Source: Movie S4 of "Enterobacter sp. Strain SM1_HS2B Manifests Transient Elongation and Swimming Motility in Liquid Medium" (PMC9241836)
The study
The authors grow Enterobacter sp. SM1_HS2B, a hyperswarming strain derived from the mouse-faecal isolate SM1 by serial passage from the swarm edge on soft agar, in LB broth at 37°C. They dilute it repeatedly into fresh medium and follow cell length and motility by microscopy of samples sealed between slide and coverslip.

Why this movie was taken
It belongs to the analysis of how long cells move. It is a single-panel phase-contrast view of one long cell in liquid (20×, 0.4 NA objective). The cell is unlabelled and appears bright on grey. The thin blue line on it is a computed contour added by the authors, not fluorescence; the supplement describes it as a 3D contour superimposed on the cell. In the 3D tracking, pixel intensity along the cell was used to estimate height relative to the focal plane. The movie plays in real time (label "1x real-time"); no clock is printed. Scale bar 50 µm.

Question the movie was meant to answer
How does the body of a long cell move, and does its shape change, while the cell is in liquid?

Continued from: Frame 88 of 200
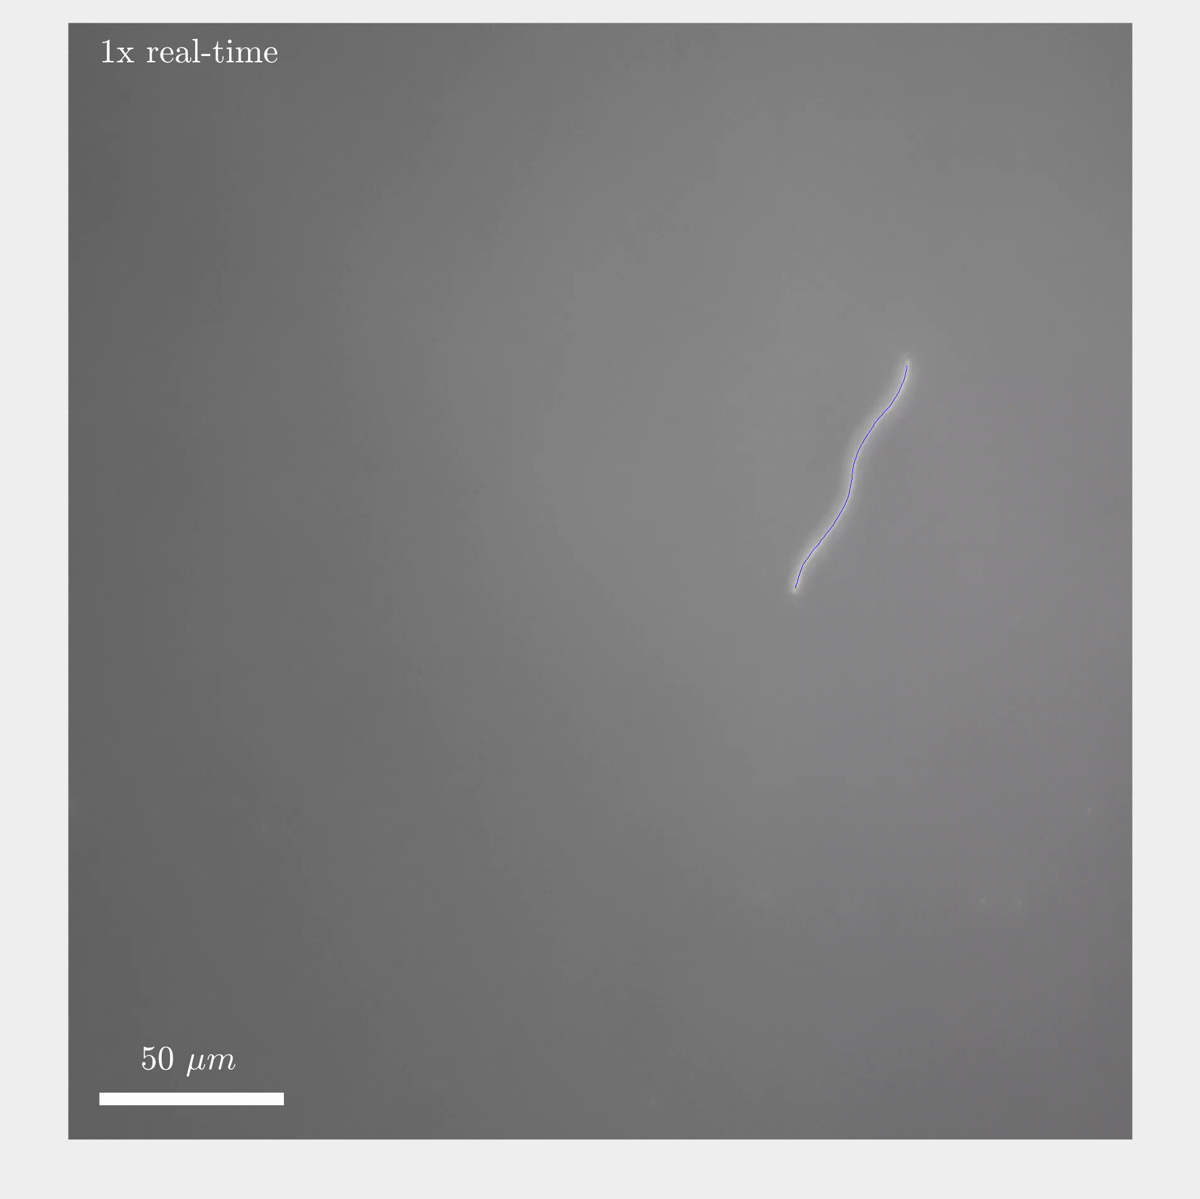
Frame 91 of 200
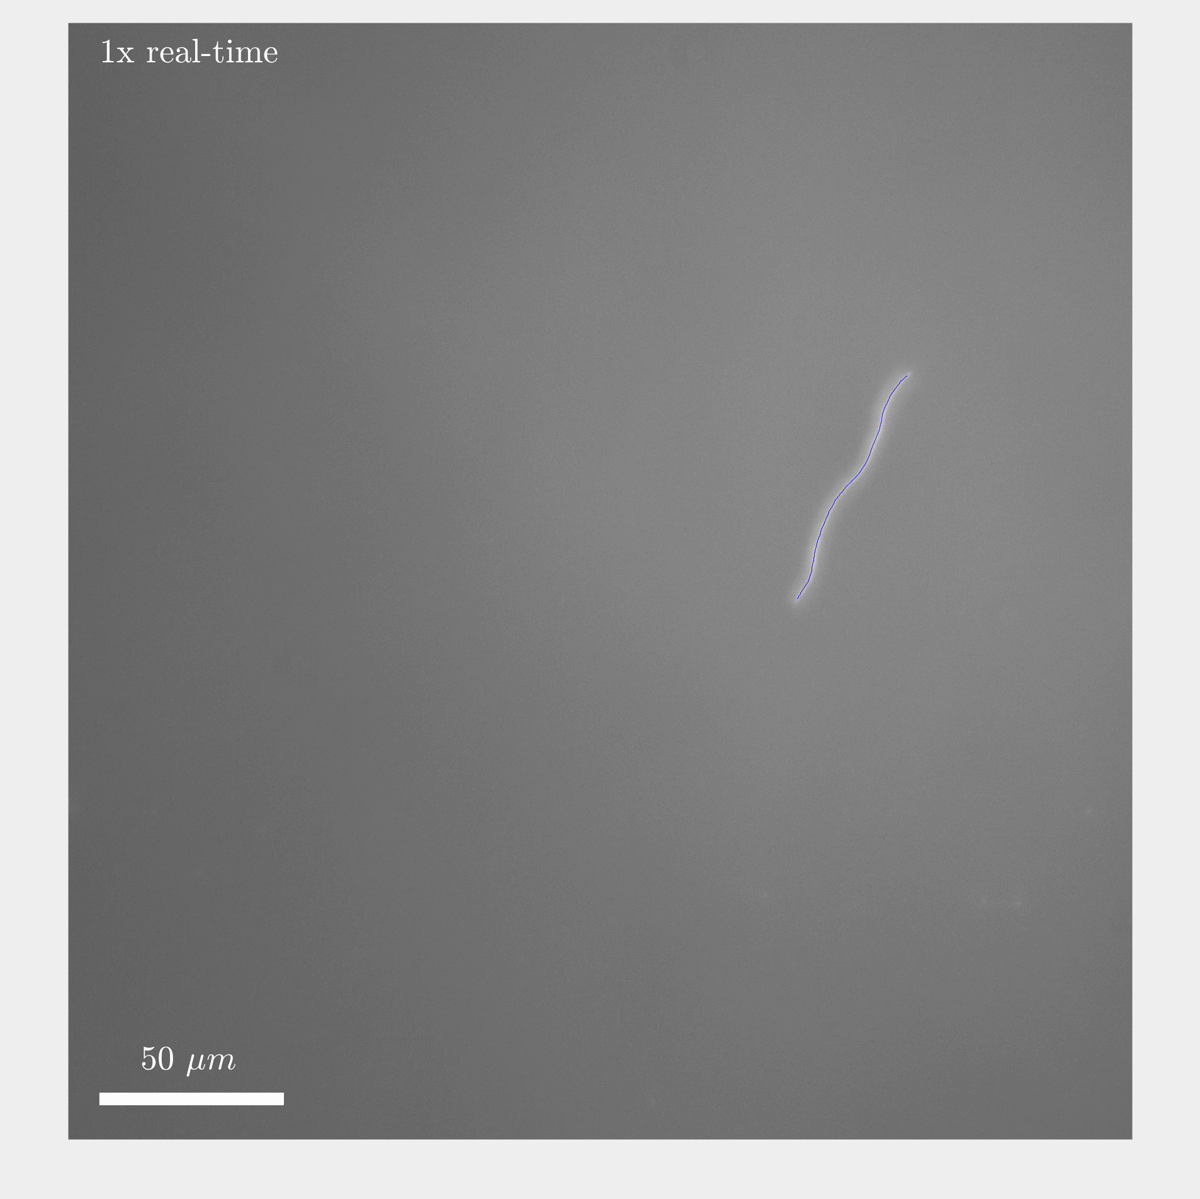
The filament rolls through about half a turn while its flagella keep driving it forward. The strong S at frame 88 weakens, becomes nearly straight with a bend close to the leading end at frame 90, then appears as roughly the mirror-image S at frame 91. A half turn in three frames puts the present roll near six to seven frames per turn, in line with the gradual quickening.

One bend can be followed from near the leading tip back to the middle of the body, about 20 µm, or half the bend spacing. A body with a real helical twist should shift its bends that far in half a turn, so the wall is less flattened than I once thought. A travelling body wave would look alike only if it bent the body in three dimensions, because the halo shows the stretches moving in depth as well.

Both ends swing sideways about 2 µm and begin to return, again moving together. The cell gains nearly 3 µm along its axis, so its thrust is essentially unchanged.

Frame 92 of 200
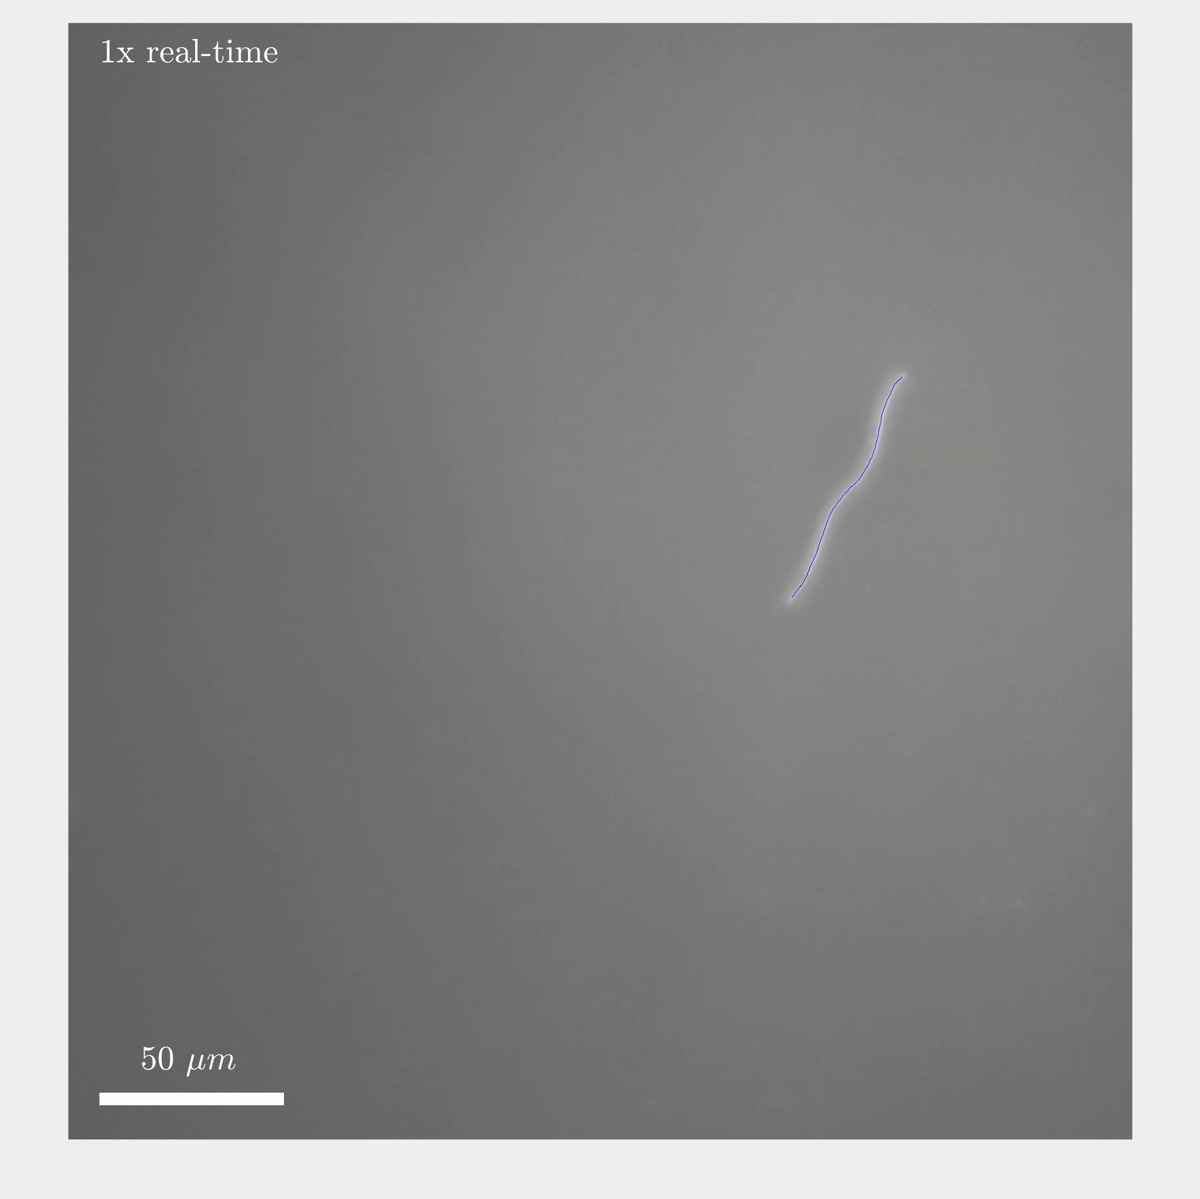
The filament continues its roll by a small step, turning a little past the mirror-image S while its flagella keep up the torque. The S is still recognisable, but the bend in the leading half tightens just ahead of mid-body, while the small kink behind the leading tip relaxes into a gentle curve. A stiff, irregularly twisted wall should change its projection unevenly like this, as curvature in one stretch turns into view while that in another turns into depth. Local flexing could produce the same change over a single step.

Both ends swing roughly 1–1.5 µm to the same side, while distant specks stay put, so the cell itself moves rather than the fluid. The gain along the axis is smaller, below 1 µm, and close to the usual pace per frame. End-to-end length stays within about 1%. The step is too short to refine the roll rate or settle the travel direction of the bends.

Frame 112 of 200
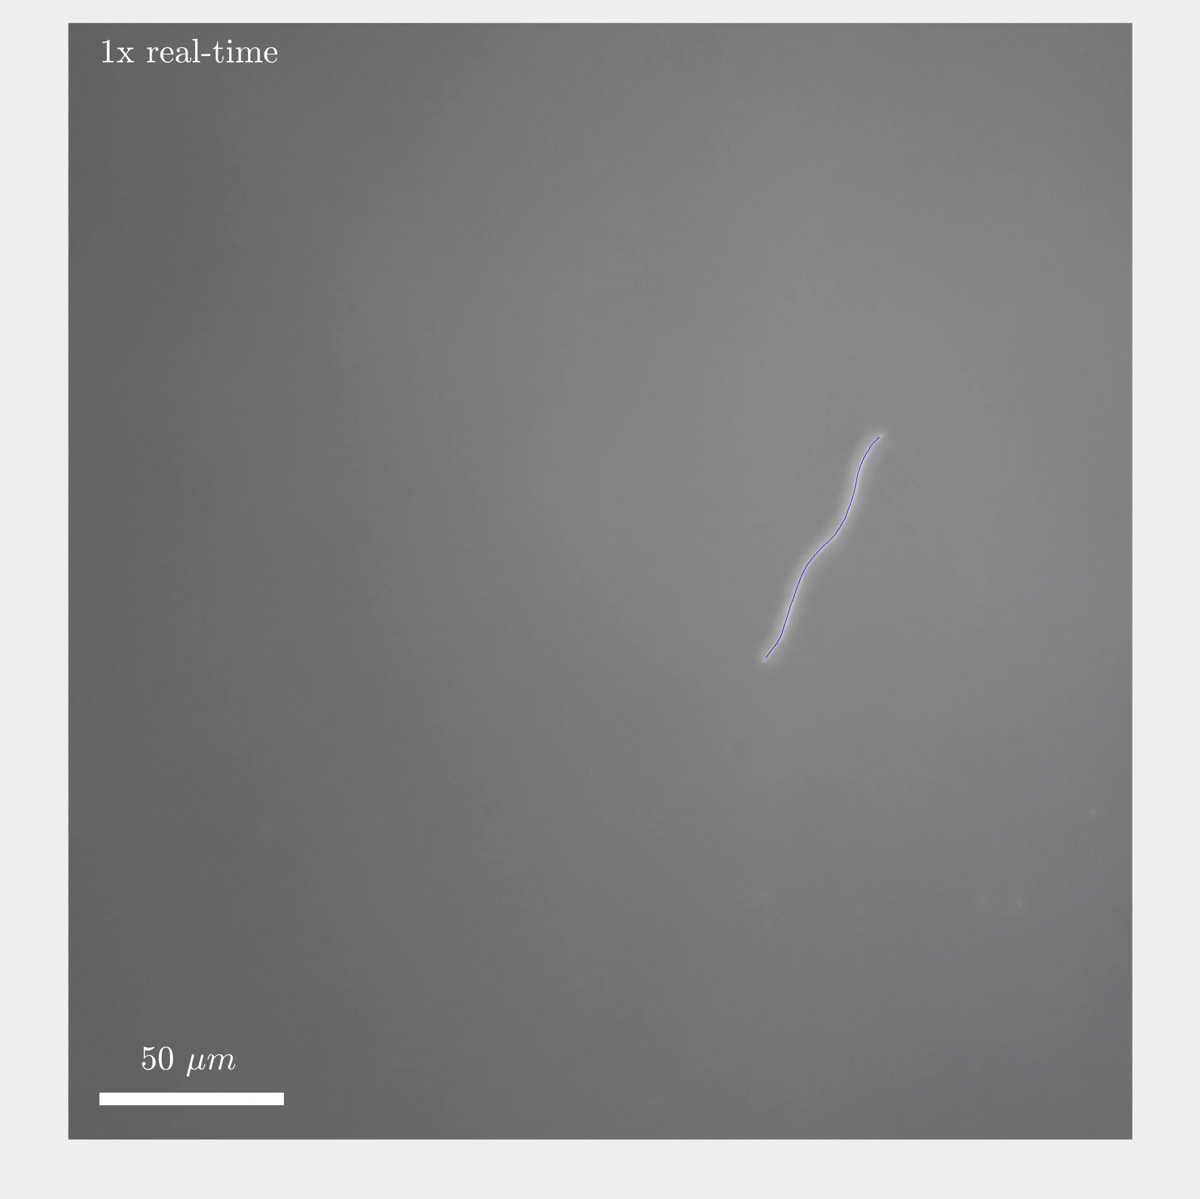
The filament keeps rolling and swimming under steady flagellar thrust, completing about three more turns with its curved shape preserved. Its strong S returns at frames 95, 102 and 109, with the approximate mirror image at 92, 99, 105 and 112, though 105 is slightly off phase. The last frame closely repeats the first, apart from a slightly stronger bend at the leading tip. Lasting curvature built into the peptidoglycan wall explains this better than irregular flexing, though a regular body wave in three dimensions would still look similar.

The cell advances about 18 µm, nearly all along its axis, with heading and length within about 1° and 1%. That gives 6.7–7 frames and about 6 µm per turn, so the roll has shortened steadily from about eight frames at the start. At low Reynolds number, a fixed shape and flagellar arrangement should link swimming speed to roll rate. Swimming has sped up by about a tenth since the first forty frames, while the roll has quickened by nearly a fifth, so faster motors could explain only part of the change; rearranged bundles or a different distance from the glass may explain the rest. Views spaced near half a turn cannot decide.

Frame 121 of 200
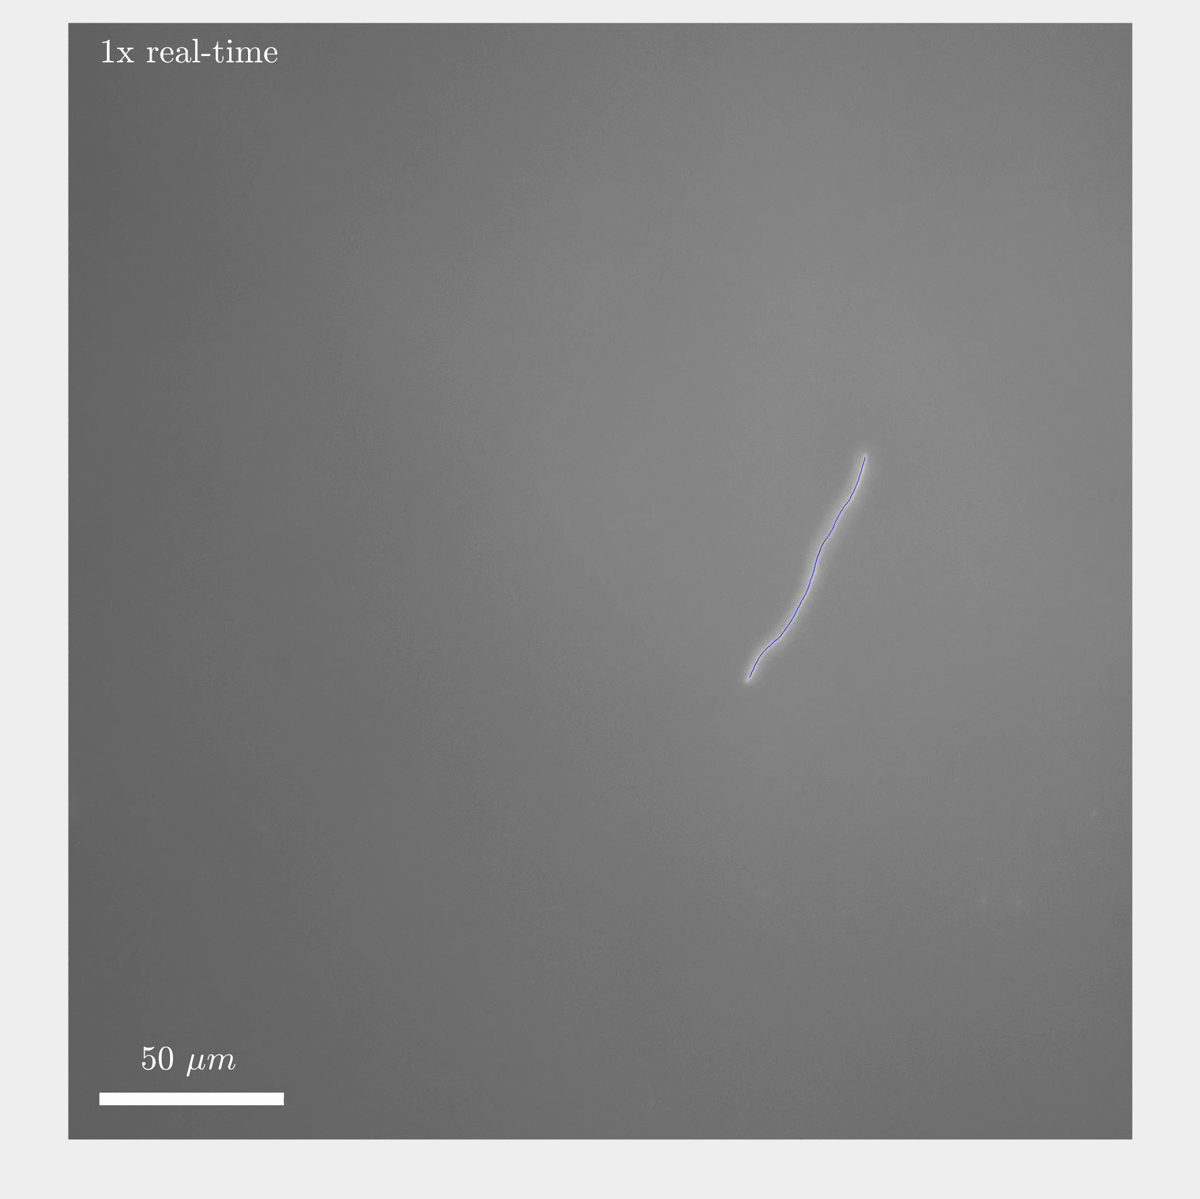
The filament rolls about one and a quarter turns while its flagella keep pushing it forward, and the direction of bend travel is now clearer. Its shape at frame 112 returns almost exactly at 119, so the present turn takes seven frames and gains just under 6 µm. By frame 121 it is approaching the S of frame 115, on the same schedule.

A bend that forms near the leading tip by frame 115 moves back through 117, 118 and 119 to about mid-body by 121, some 30 µm, while a new one replaces it at the tip. Rearward travel through these closely spaced views fits a twisted wall rolling in the forward-screwing sense, and makes reverse aliasing less likely. A rearward body wave would look the same, and handedness still needs depth data.

The cell gains about 7 µm along its axis. Both ends swing sideways together but nearly realign at matched phases, as wobble predicts.

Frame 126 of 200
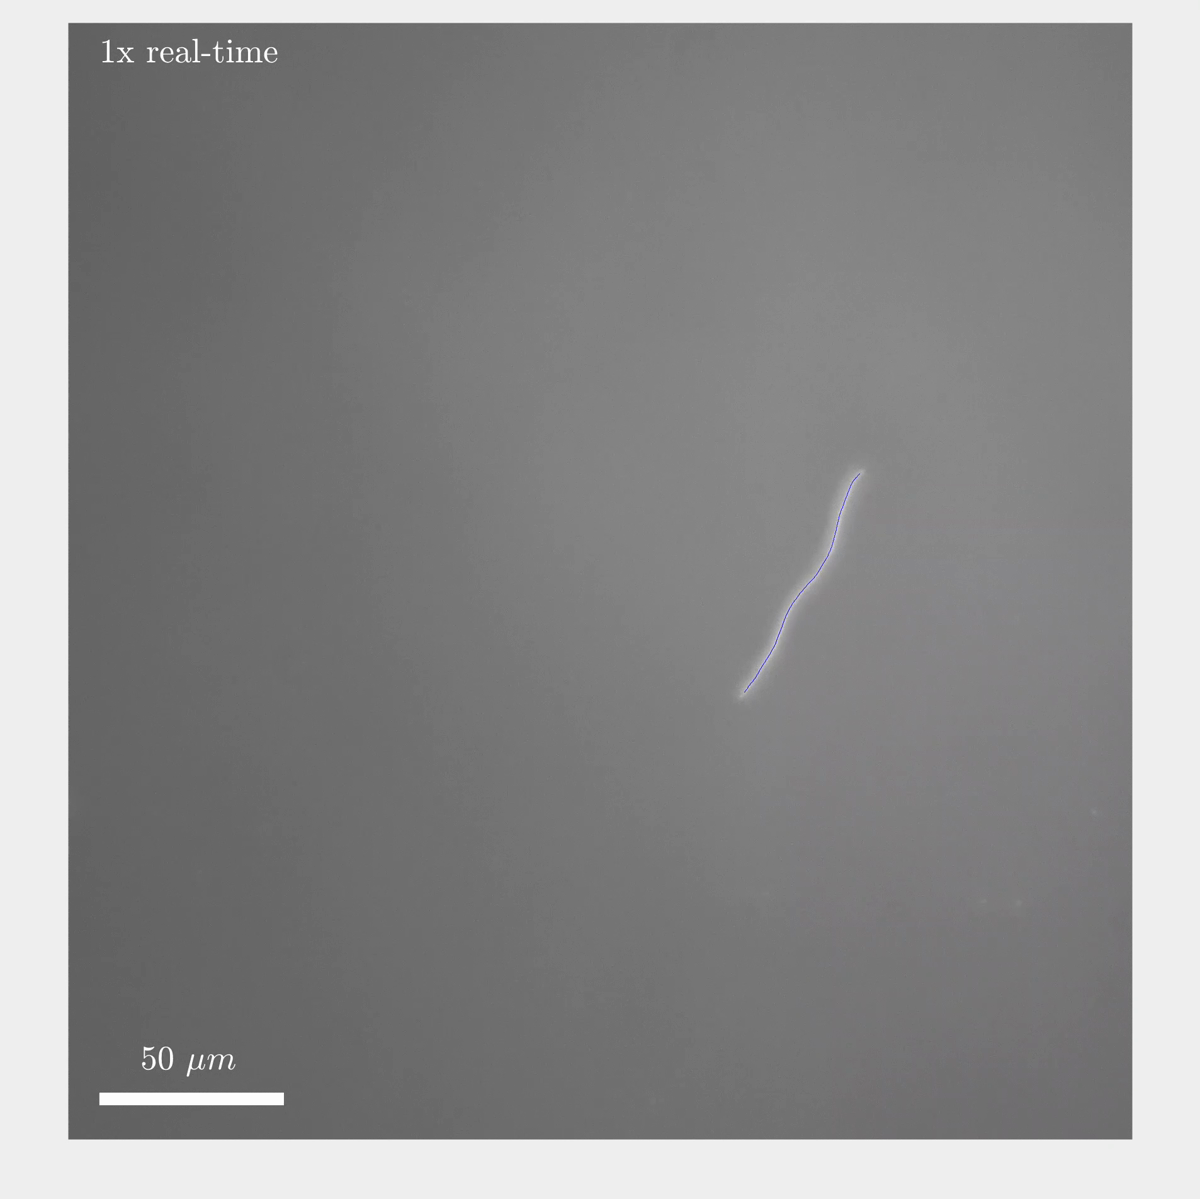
The filament rolls through about three-quarters of a turn under steady flagellar thrust, at just under seven frames per turn. Its strong S returns at frame 122, seven frames after 115, fades to a nearly straight body with a bend close to the leading tip at 124, and becomes the approximate mirror image by 125–126, as expected from 119.

The wobble also looks balanced along the body. Both ends swing about 3 µm to one side by frames 123–124 and then swing back, while mid-body appears to move the opposite way. With negligible inertia and no outside sideways push, a bowed cell should roll about an axis passing between its middle and its ends. A body wave would be balanced too, but the halo changes in depth along the cell, so it would have to bend in three dimensions.

The bend behind the leading tip moves back roughly 20 µm, but unevenly, mostly between 124 and 125, which suits an irregularly twisted wall. The cell gains just over 4 µm along its axis, with length and heading essentially unchanged.

